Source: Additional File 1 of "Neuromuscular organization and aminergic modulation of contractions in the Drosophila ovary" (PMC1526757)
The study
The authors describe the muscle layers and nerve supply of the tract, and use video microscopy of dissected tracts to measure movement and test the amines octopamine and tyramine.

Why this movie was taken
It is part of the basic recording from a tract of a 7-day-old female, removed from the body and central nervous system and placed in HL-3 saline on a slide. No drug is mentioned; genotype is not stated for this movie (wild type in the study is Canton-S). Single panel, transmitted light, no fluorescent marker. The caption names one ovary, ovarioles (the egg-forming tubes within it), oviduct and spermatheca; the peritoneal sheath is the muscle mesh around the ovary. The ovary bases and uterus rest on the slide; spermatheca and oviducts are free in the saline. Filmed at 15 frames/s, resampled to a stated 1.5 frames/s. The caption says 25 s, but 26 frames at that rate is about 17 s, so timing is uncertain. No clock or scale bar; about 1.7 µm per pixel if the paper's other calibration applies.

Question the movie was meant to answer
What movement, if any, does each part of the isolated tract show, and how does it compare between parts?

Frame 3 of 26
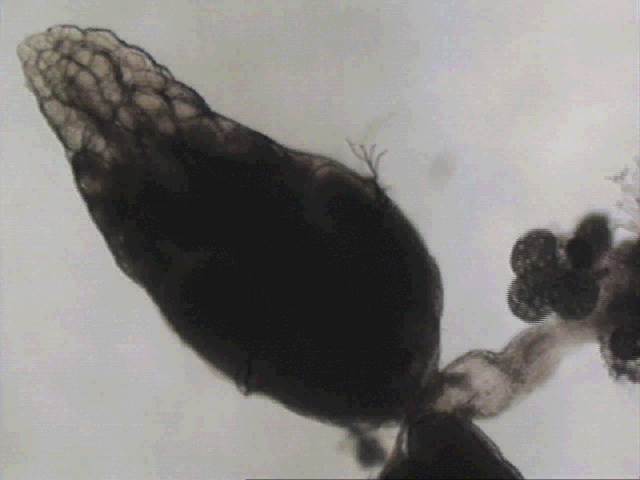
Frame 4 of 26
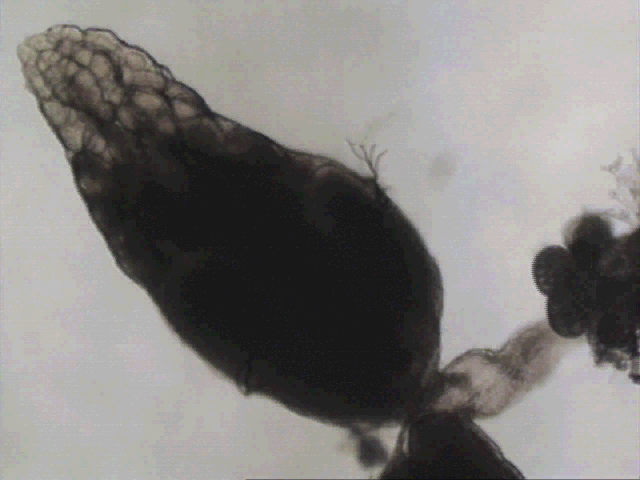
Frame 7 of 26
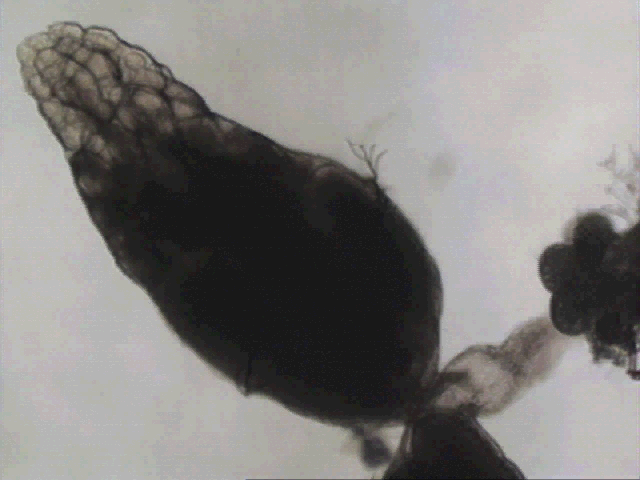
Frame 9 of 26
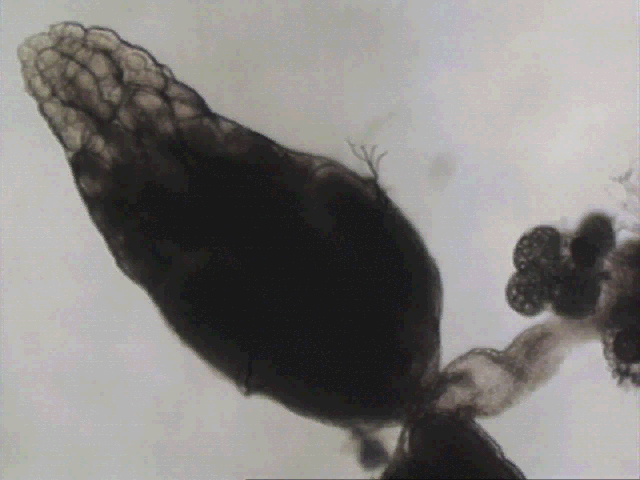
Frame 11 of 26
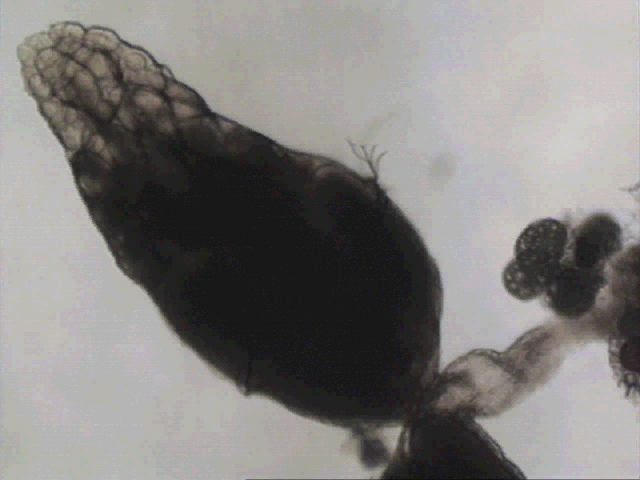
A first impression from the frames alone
The distal twist behaves like a latch: fast entry, a held posture, and return through almost the same intermediate posture. Seen: the cluster of bodies turns in frame 3, packs over the oviduct in frame 4, stays near that posture with only slight rocking through frame 8, and swings back in frame 9. Frame 9 closely resembles frame 3, and frames 10-11 are close to frame 1. So the tissue appears to retrace one path out and back, with a plateau of about five samples (about 3 s at the stated rate) between two rapid transitions, then a slower creep. Inference: this fits a sustained (tonic) contraction of uterine or distal oviduct muscle that twists the tract about a hinge and then releases, better than a single twitch or drift in the saline. It is the largest movement in the recording, it occurs once, and the tissue powering it lies partly outside the field. A mechanical snap between two stable folded postures is a creative alternative, since a small change in muscle tone could then give a large, fast swing.

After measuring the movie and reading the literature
Known spermatheca swing: quick flip, hold, slower return
In one isolated fly reproductive tract, the sperm-storage organ and tissue beside it flip over quickly, hold for a few seconds and swing back more gradually, a repeating movement that the authors had already plotted and described.

The cause of this movement cannot be tested here: there is no muscle signal, no full-rate video, and the tissue is cut by the frame edge. What can be judged is the motion, in one event, one movie and one tract.

The flip and hold are real. The vesicle-filled cluster turns downward in frame 3, lies folded against the oviduct in frames 4-8 and is most of the way back in frame 9. All 105 comparisons of a held frame with an outside frame exceed all 10 comparisons within the hold (38.8-48.7 against 8.7-18.0). Trachea on the ovary does not follow it, so drift of slide or tract is excluded.

Two parts of the first description need correcting. The transitions are not shown to be equally rapid: frame 3 is torn between interlaced fields and frame 4 partly so, while frames 9 and 10 are not, and two control regions stay flat. The beginning of the return was not sampled and may be fast. And the path is only roughly retraced. Frame 9 is the closest match to frame 3, but with three landmarks the outgoing frames lie 4.1-5.6 px off the return axis, against 0.9-3.6 px for return frames. With one outgoing intermediate, neither a single path nor a loop is proved. The hold also jitters, and the final posture differs slightly from the first.

The source paper then explains the event. Figure 7C labels this cluster the spermatheca, and the movie is a stretch of the Figure 7 recording. Its trace shows 12 large events in ten minutes by my count, so 'occurs once' reflects a short clip. The 2 enlarged events have a steep fall, a rough floor and a slower return with a tail. The text gives 1.5 per minute, each 5-6 s, and says the duct contracts, rotates or uncurls. The hold fits 5-6 s only if the clip lasts about 25 s; at 1.5 frames/s it is nearer the shorter plotted event.

I conclude that this is the published spermathecal event. Sustained muscle activity is the likeliest cause, but inferred; a snap on entry, or a posture released by relaxation, is not excluded. The proposed uterine or distal-oviduct muscle is not shown. Tissue at the right edge moves about 32 px with the cluster, but may be pulled by it. Figure 4 shows circular fibres only, which does not settle the matter.

What is left beyond the paper is small: neighbouring tissue shares the swing. The nearest other paper I opened reports calcium waves in the seminal receptacle, not a twist.

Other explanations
1. Uterine or common-oviduct roll carries the spermatheca (0.2). For: lower-right tissue moves about 32 px in step. Against: legend says the uterus lies on the slide; paper assigns motion to the duct; edge tissue is not identified and may be pulled. Fig. 4 shows only circular fibres in oviduct and uterus, which neither explains nor excludes a twist.
2. Mechanical snap between two folded postures (0.1 as main cause). For: fast entry; the start of the return is unsampled. Against: graded end of return in frames 9-11, jitter in the hold, tail in 2 of 2 published returns.
3. Muscle relaxation, with the rest pose being the contracted one (0.1): 'uncurls' allows this. Nothing in the movie decides it.
4. Drift, slide movement or splice (<0.02): trachea 0 px through frame 17, no duplicates, matching published trace.
5. Brief twitch (<0.03): five similar samples and the plotted square wave.
6. Focus change (<0.03): lobes darken in frames 4-8, but outlines shift by tens of pixels, so overlap or turning in depth is likelier.

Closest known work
PMC1526757 (opened): same recording, same kind of event and same cause class. Left as new: only two-dimensional landmarks and the shared movement of edge tissue, in 1 event.
PMC10917510 (opened): nearest other paper; spontaneous calcium waves in seminal receptacle muscle and octopamine-evoked calcium in spermathecal secretory cells. Different organ or cell type, no twist or hold.
PMC7137968 (keyword search of its text only, a check, no match); abstract mentions a muscular spermathecal duct.
PMC5791332, PMC11327148: not opened; openings only.

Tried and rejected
Duplicate or spliced frames: none. Left-edge tracking of the cluster: depends on threshold because lobes swap at the edge. Phase correlation between fields: mostly missed visible tearing in frame 3, replaced by local search and a tearing index that finds frame 3 and stays flat in two controls. Lobe tracking in frames 4-8: unreliable from overlap. My earlier statement that outbound frame 3 lies within about 2 px of the return line is withdrawn; with three landmarks it is 5.6 px off. No absolute speed is given because field and frame timing are not documented.

